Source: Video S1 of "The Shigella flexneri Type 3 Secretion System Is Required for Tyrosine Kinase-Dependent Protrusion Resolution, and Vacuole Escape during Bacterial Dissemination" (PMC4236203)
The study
The authors infect monolayers of the human intestinal cell line HT-29 with the bacterium Shigella flexneri (serotype 2a strain 2457T), follow individual bacteria by live imaging, and test whether the Type 3 Secretion System, a needle-like apparatus that delivers bacterial proteins into host cells, plays a part in dissemination within the monolayer.

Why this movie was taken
It is part of the basic description of the wild-type strain, with no mutation or drug treatment. HT-29 cells express a plasma membrane-targeted YFP (yellow); the bacteria express IPTG-inducible CFP (blue/cyan). A low bacterial dose was used, and extracellular bacteria were killed with gentamicin. Single panel, spinning disc confocal; Z-stacks were taken every 5 min in sessions starting about 2.5 h after infection. The paper's representative images are merged stacks without the basal membrane planes; it is not stated whether this applies to the movie. 16 frames, about 75 min in total. Scale bar 5 µm. No clock is printed.

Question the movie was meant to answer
Where are individual wild-type bacteria relative to the host cell membranes over time, and do the bacteria or the membranes near them change?

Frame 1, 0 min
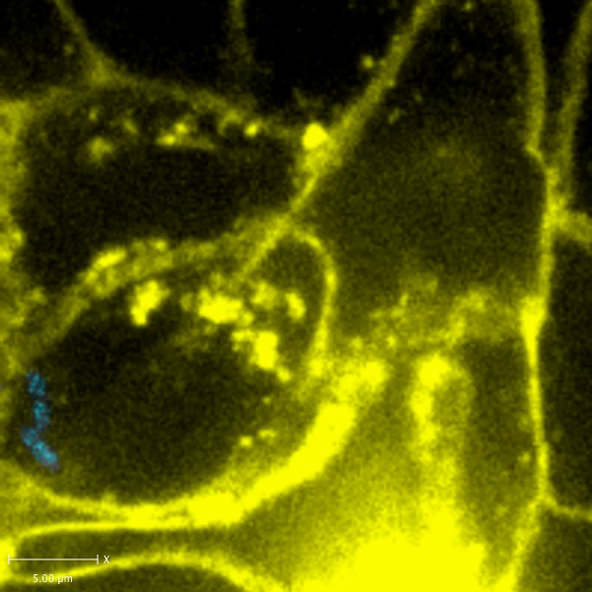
This is a layer of HT-29 intestinal epithelial cells joined along shared borders, and *Shigella* is living inside one of them. Membrane-targeted YFP outlines each cell and also marks internal clusters, probably endosomes or Golgi carrying the reporter. CFP marks the bacteria.

From other work, *Shigella* enters epithelial cells using its Type 3 Secretion System, breaks out of the entry vacuole and multiplies in the cytosol. Its surface protein IcsA recruits N-WASP and Arp2/3, and the resulting actin tail propels the bacterium into the plasma membrane. This pushes a protrusion into the neighbour, which engulfs it as a vacuole with two membranes, one from each cell. The bacterium must then break out again. Membrane YFP can reveal such wrapping, so the movie can ask when a bacterium is enclosed and when it is free.

Now, the bacteria lie inside one rounded cell near its lateral border, as a kinked chain about 5–6 µm long. That length fits two or three rods end to end, probably recent division products. No YFP outline surrounds them, so they are probably free in the cytosol, although a faint or out-of-plane membrane could be missed. No bacterium is visible in a protrusion or in a neighbouring cell; actin is unlabelled, so motility must be inferred from displacement.

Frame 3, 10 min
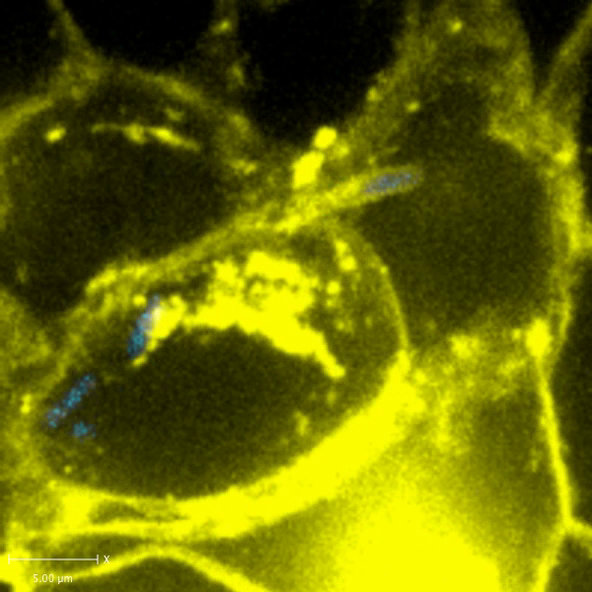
One *Shigella* has begun cell-to-cell spread. By 5 min a rod sits at the far end of the infected cell, closely sheathed in membrane YFP and pushing into the adjacent cell. By 10 min its tip is about 4–5 µm further in, trailing a YFP-rich stalk back to the junction. The continuous stalk suggests a protrusion still attached to its donor, not yet a sealed vacuole. Advance is about 1 µm/min, slower than actin-based movement usually is in open cytosol, as expected if the tail is working against two membranes and junctional tension. The donor is probably the infected cell, though the base lies where three cells meet.

The rod may have left the original chain, needing about 18 µm of travel in 5 min, or may have risen from another plane. The chain itself has broken into separate rods without clear YFP outlines, so these remain probably cytosolic; one lies against the YFP-rich internal membranes, but contact is not enclosure.

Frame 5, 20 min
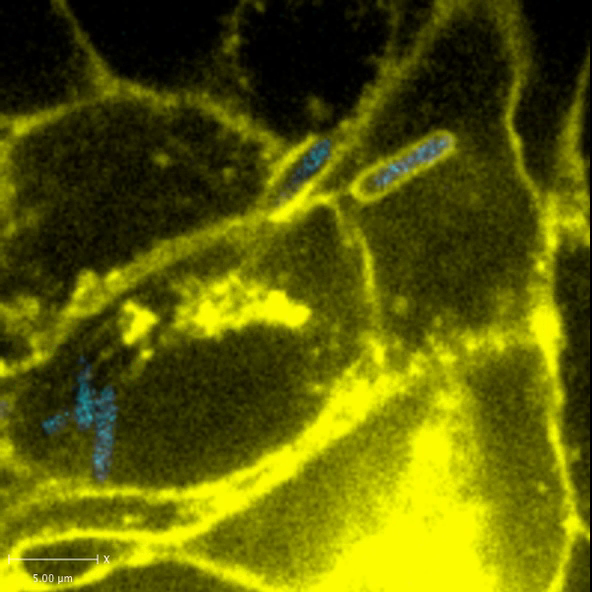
The first *Shigella* has stopped advancing and now lies in a membrane capsule that resembles a vacuole inside the neighbouring cell. The protrusion tip gained another 2.5 µm or so by 15 min, then stayed put to 20 min, while its YFP-rich stalk gave way to a smooth, rounded membrane behind the bacterium. In HT-29 cells, other work describes a vacuole-like protrusion at this stage, lined with membrane all round but still tethered to its donor once the neck collapses (PMC4786538). No tether shows here, but the capsule's rear lies within about 1.5 µm of the junction and the whole field looks sharper and differently sectioned, so sealing cannot be judged. The space behind the bacterium is where an actin tail would sit.

The rod's CFP now spans about 5 µm, against 3.5 µm at 10 min. That is too fast for growth alone, so it has probably also levelled into the plane; its length suits a cell close to division.

A second rod now appears at the junction, flanked by YFP membrane along both sides. It may be another protrusion forming, or a bacterium already there in another plane.

The infected cell's remaining rods have shifted and crossed one another, away from the internal YFP membranes and still without outlines. This supports the earlier reading that they are cytosolic and that the contact was not enclosure.

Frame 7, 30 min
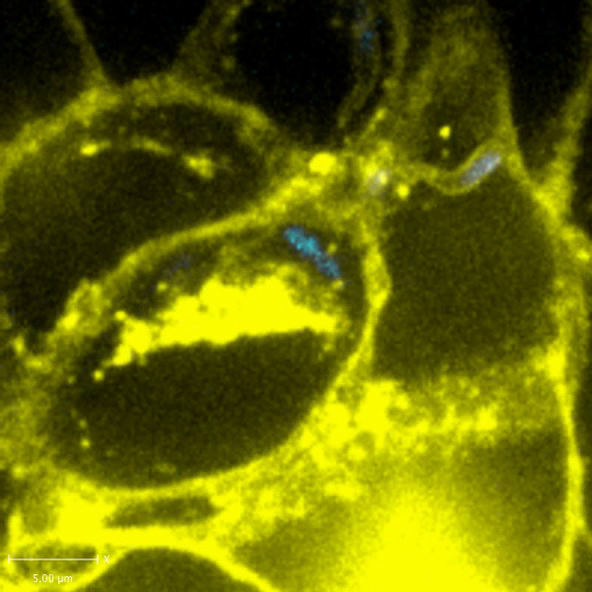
The first *Shigella* has probably divided inside its membrane sleeve, and its leading half is still tied to the donor cell. At 25 min the membrane drew tight and irregular around the bacterium, with the tip slightly back toward the junction, and CFP dropped sharply at mid-length, leaving two segments of about 2.5–3 µm. By 30 min a rod of about 3 µm lies about 4 µm deeper in the neighbour, while a second, slightly shorter CFP body stays at the junction within YFP membrane, as expected for two sisters, although two bacteria overlapping at 25 min would look similar.

Behind the leading rod, the two walls of YFP merge into one thin, sinuous line running back toward the junction. This looks like a collapsed neck, the tether of a vacuole-like protrusion described in these cells (PMC4786538), so the 20 min capsule had probably not sealed. A new protrusion in a shifted plane is less likely.

*Shigella* is also spreading on a second front. The junctional rod left an emptied membrane pocket by 25 min. A dim rod then appears farther along the border and, by 30 min, between parallel membranes, probably a long protrusion into the YFP-poor neighbour.

The infected cell's rods have dispersed, and one unsheathed rod now lies near the exit junction, consistent with cytosolic actin-based motility.

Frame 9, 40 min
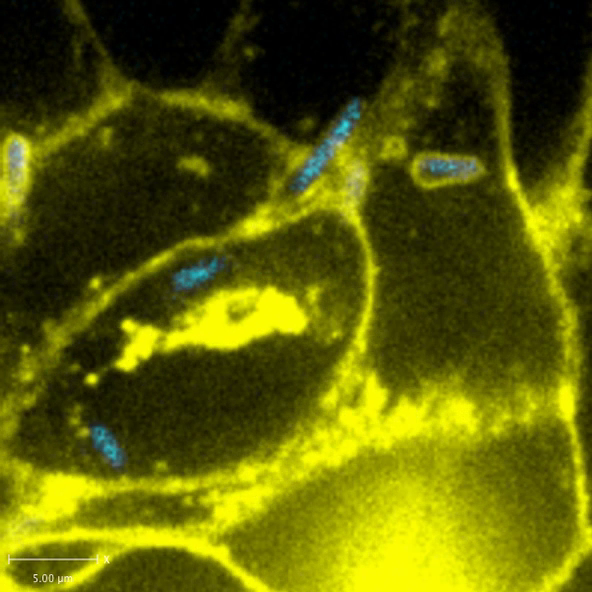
The leading *Shigella* has probably passed from a tethered protrusion into a vacuole inside the neighbouring cell. At 35 min it still sat at the end of its sinuous YFP tether, only about 1 µm further on. By 40 min a closed YFP membrane surrounds the rod, the tether is gone, and a gap of 2–3 µm separates it from the junction. From other work, loss of the tether marks a true double-membrane vacuole, possibly through Dynamin 2 (PMC4786538). The capsule lies about 2 µm back from the rod's last position, perhaps because the tether shortened as it was cut, and a small YFP ring in the gap may be a remnant of it. The plane also seems to have shifted, so an out-of-plane neck remains possible, though the gap makes this case stronger than at 20 min. The trailing CFP body remains at the junction within YFP membrane, dim at 35 min and clearer at 40 min.

The second front may be failing. CFP persists in the long protrusion at 35 min but is no longer seen there at 40 min, when a roughly 6 µm rod or dividing pair, without a complete sheath, lies back near the junction at the YFP-poor neighbour's edge. It may be the same bacterium fallen back about 7 µm, as collapsing protrusions do in other work (PMC8853559), or another one arriving.

Another sheathed bacterium is now seen at the far-left border. The infected cell's own rods keep relocating without outlines, so this cell probably still supplies motile bacteria.

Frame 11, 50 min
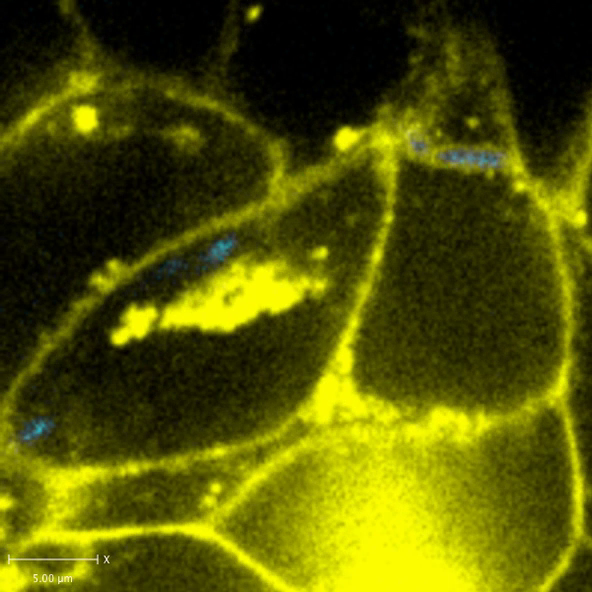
The leading *Shigella* is probably still trapped in membrane inside the neighbouring cell. At 45 min YFP fits tightly around the rod, which has swung by roughly 50° with no stalk visible, as expected if the compartment had been cut loose. By 50 min the rod lies across the recipient again near its far border, with fainter YFP along both sides, so escape into the cytosol is not shown.

The smaller CFP body, only a faint trace at 45 min, now sits between the rod and the exit junction in a YFP-lined stretch reaching back toward that junction. It is about 4 µm further in than at 40 min, so the trailing bacterium, probably the first rod's sister, seems to be entering by the same route; a surviving neck in another plane would also fit, which weakens the case for sealing at 40 min.

The rod beside the YFP-poor neighbour slips back about 3 µm along the infected cell's border by 45 min, flanked by membrane, and is gone at 50 min. This fits a failed protrusion returning to its donor, but its return is not seen. The infected cell's rods fade at 45 min, then two reappear without outlines, more likely a focal change than loss.

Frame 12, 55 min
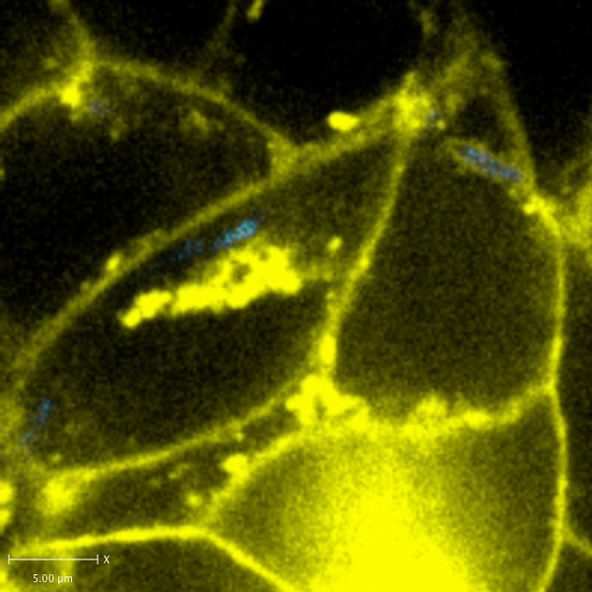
The first *Shigella* is still held in membrane within the recipient cell, and the compartment again looks closed. YFP follows both sides of the rod and curves around its rear, leaving a gap of about 2 µm to the exit junction where 50 min showed a YFP-lined stretch. This favours a vacuole, although a neck in another plane could still persist. The rod has tilted by roughly 20° and its leading end nears the recipient's far border, where its sheath is hard to separate from that border. Escape is therefore not shown. The smaller CFP body has dimmed to a speck beside the junction, so it probably lies mostly out of plane.

In the infected cell, the two rods beside the internal YFP membranes shifted by about 1.5 µm, much of it shared with those membranes, so there is little sign of actin-based motility here. The rod at the cell's far end has turned more steeply, still without an outline. A very faint CFP patch near the upper-left neighbour's border may be another bacterium, mostly out of focus.

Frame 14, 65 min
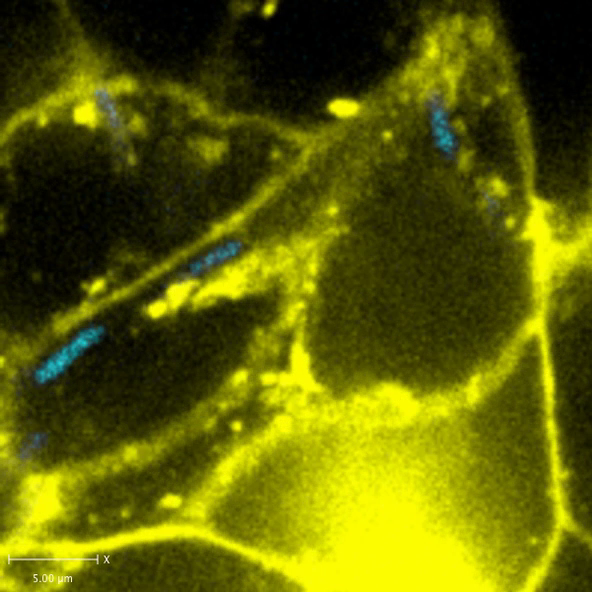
A vacuole inside the recipient cell is probably breaking down, the step from other work that frees the bacterium into fresh cytosol. At 60 min the first rod is steeper, with YFP still along its sides and rear. By 65 min separate YFP puncta replace that continuous outline, much like the vacuole remnants reported after wild-type escape in these cells (PMC8853559). A brighter CFP rod now lies 4–5 µm back toward the exit junction, without a clear sheath: YFP over it is no higher than in the surrounding cytosol, as for the infected cell's free rods.

Which bacterium this is remains open. It may be the escaped first rod, since a motile bacterium could cover that distance in 5 min. However, a faint CFP patch persists among the puncta, within 1 µm of the first rod's last position, and the bright rod lies only about 1 µm from where the smaller junctional body was, so it may be that second bacterium coming into view. Membranes throughout the field also look broader, suggesting a shifted plane, so escape is likely but unproven.

In the infected cell, another unsheathed rod comes into view at the far end by 60 min and brightens by 65 min, consistent with a continuing cytosolic population. The faint patch in the upper-left neighbour now resolves as a rod near its border, supporting a bacterium there, though its route is unseen.

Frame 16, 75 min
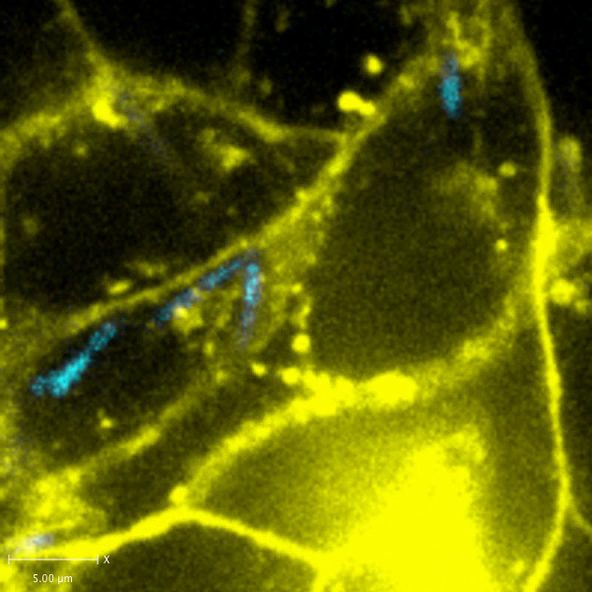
*Shigella* may be spreading beyond the first recipient cell. At 70 min a small CFP body enclosed by a YFP ring appears just across the recipient's opposite border, in the next cell, as expected for a protrusion or vacuole seen end-on. By 75 min that spot is gone, and the only CFP on that side is a faint trace in a YFP structure some 6–7 µm away along the border, which need not be the same bacterium. The spot could be the first rod, since the faint patch among the puncta disappears by 70 min, but no crossing is seen and it could have come from another cell.

The brighter rod in the recipient still has no clear sheath, consistent with cytosolic life. It moves only about 2.5 µm in 10 min toward the recipient's narrow apex near the exit junction, partly with nearby membranes, so active motility is not shown.

In the infected cell, a second unsheathed rod joins the one beside the internal membranes, forming a V. By 75 min its arms span about 7 and 5 µm, and the longer arm is narrowed midway, like two rods end to end. The far-end rod, smooth at 65 min, is slightly pinched at 70 min and clearly pinched by 75 min, when it spans about 7 µm. Growth and division are likely, though overlap or refocusing could contribute. Another CFP body lies within YFP-rich membrane near the cell's lower-left border, origin unseen.

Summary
*Shigella* spreads by turning host actin into a motor. From other work, IcsA-driven tails push bacteria into the plasma membrane; the protrusion's neck then collapses to a tether (a vacuole-like protrusion), the tether is lost to give a double-membrane vacuole, and the bacterium breaks out. The Type 3 Secretion System is implicated in both resolving the protrusion and escaping the vacuole (PMC4786538).

At 0 min the bacteria lay in one HT-29 cell without YFP outlines, probably free in the cytosol. From 5–15 min one rod advanced into the neighbour in a YFP-lined protrusion, and by 20 min it occupied a smooth capsule. At 25 min the membrane tightened and the rod looked pinched in two; at 30–35 min the leading half sat at the end of a thin, sinuous tether while the other stayed at the junction. By 40 min a closed capsule lay apart from the junction, probably a vacuole, and YFP still bordered the rod at 60 min. At 65 min puncta replaced that outline and an unsheathed rod appeared nearby, suggesting escape. A second protrusion, into the YFP-poor neighbour (30–35 min), may have failed. A CFP body in a YFP ring at 70 min hinted at further spread. The infected cell kept unsheathed rods through most of the movie, with probable growth and division.

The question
The movie answers partly. It clearly shows both unsheathed and membrane-wrapped bacteria: rods without outlines in the infected cell (0, 20, 40, 55 and 75 min), a stalked protrusion (10 min), a tethered one (30–35 min) and capsules in the neighbour (20 and 40 min). The membrane near the first bacterium clearly changes, from stalk to smooth capsule, tight irregular sheath, thin tether, closed capsule and finally puncta (65 min). The bacterium advances, stalls, probably divides and reorients.

Sealing at 40 min is probable. Escape at 65 min is likely but unproven, because focus shifts, a second CFP body was nearby, frames are 5 min apart, and outlines also fade at times around trapped, secretion-depleted bacteria in the same study. By 75 min the visible recipient rod is unsheathed, but it could be either the first rod or its trailing sister.

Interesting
1. Exits cluster where three cells meet: the first protrusion, the junctional rod and later traffic all pass there (5–50 min). Tricellular junctions have been proposed as favoured exits in other epithelial work (reviewed in PMC4786538). Moderately sure, from one site. Test: map exits against a tricellulin marker, then deplete tricellulin.

2. One protrusion may carry two sisters: CFP pinches mid-rod inside the sheath at 25 min, then one body leads at the end of a tether while the other waits at the junction and later follows (30–50 min). A shared, re-used route could keep the neck open and delay sealing. Moderate confidence in the division, low in the delay, since planes shifted. Test: fast Z-stacks with actin and septum reporters, comparing sealing times for dividing and non-dividing bacteria.

3. The infected cell's internal YFP membranes are scattered clusters at 0 min, a compact mass at 40–55 min and dispersed at 75 min, when rods lie among them. Infection might be remodelling Golgi or endosomes; *Shigella* is reported to cause Golgi stress (PMC9345896). Low confidence, because refocusing could mimic it. Test: follow Golgi and endosome markers in whole-cell stacks, comparing infected with uninfected cells.

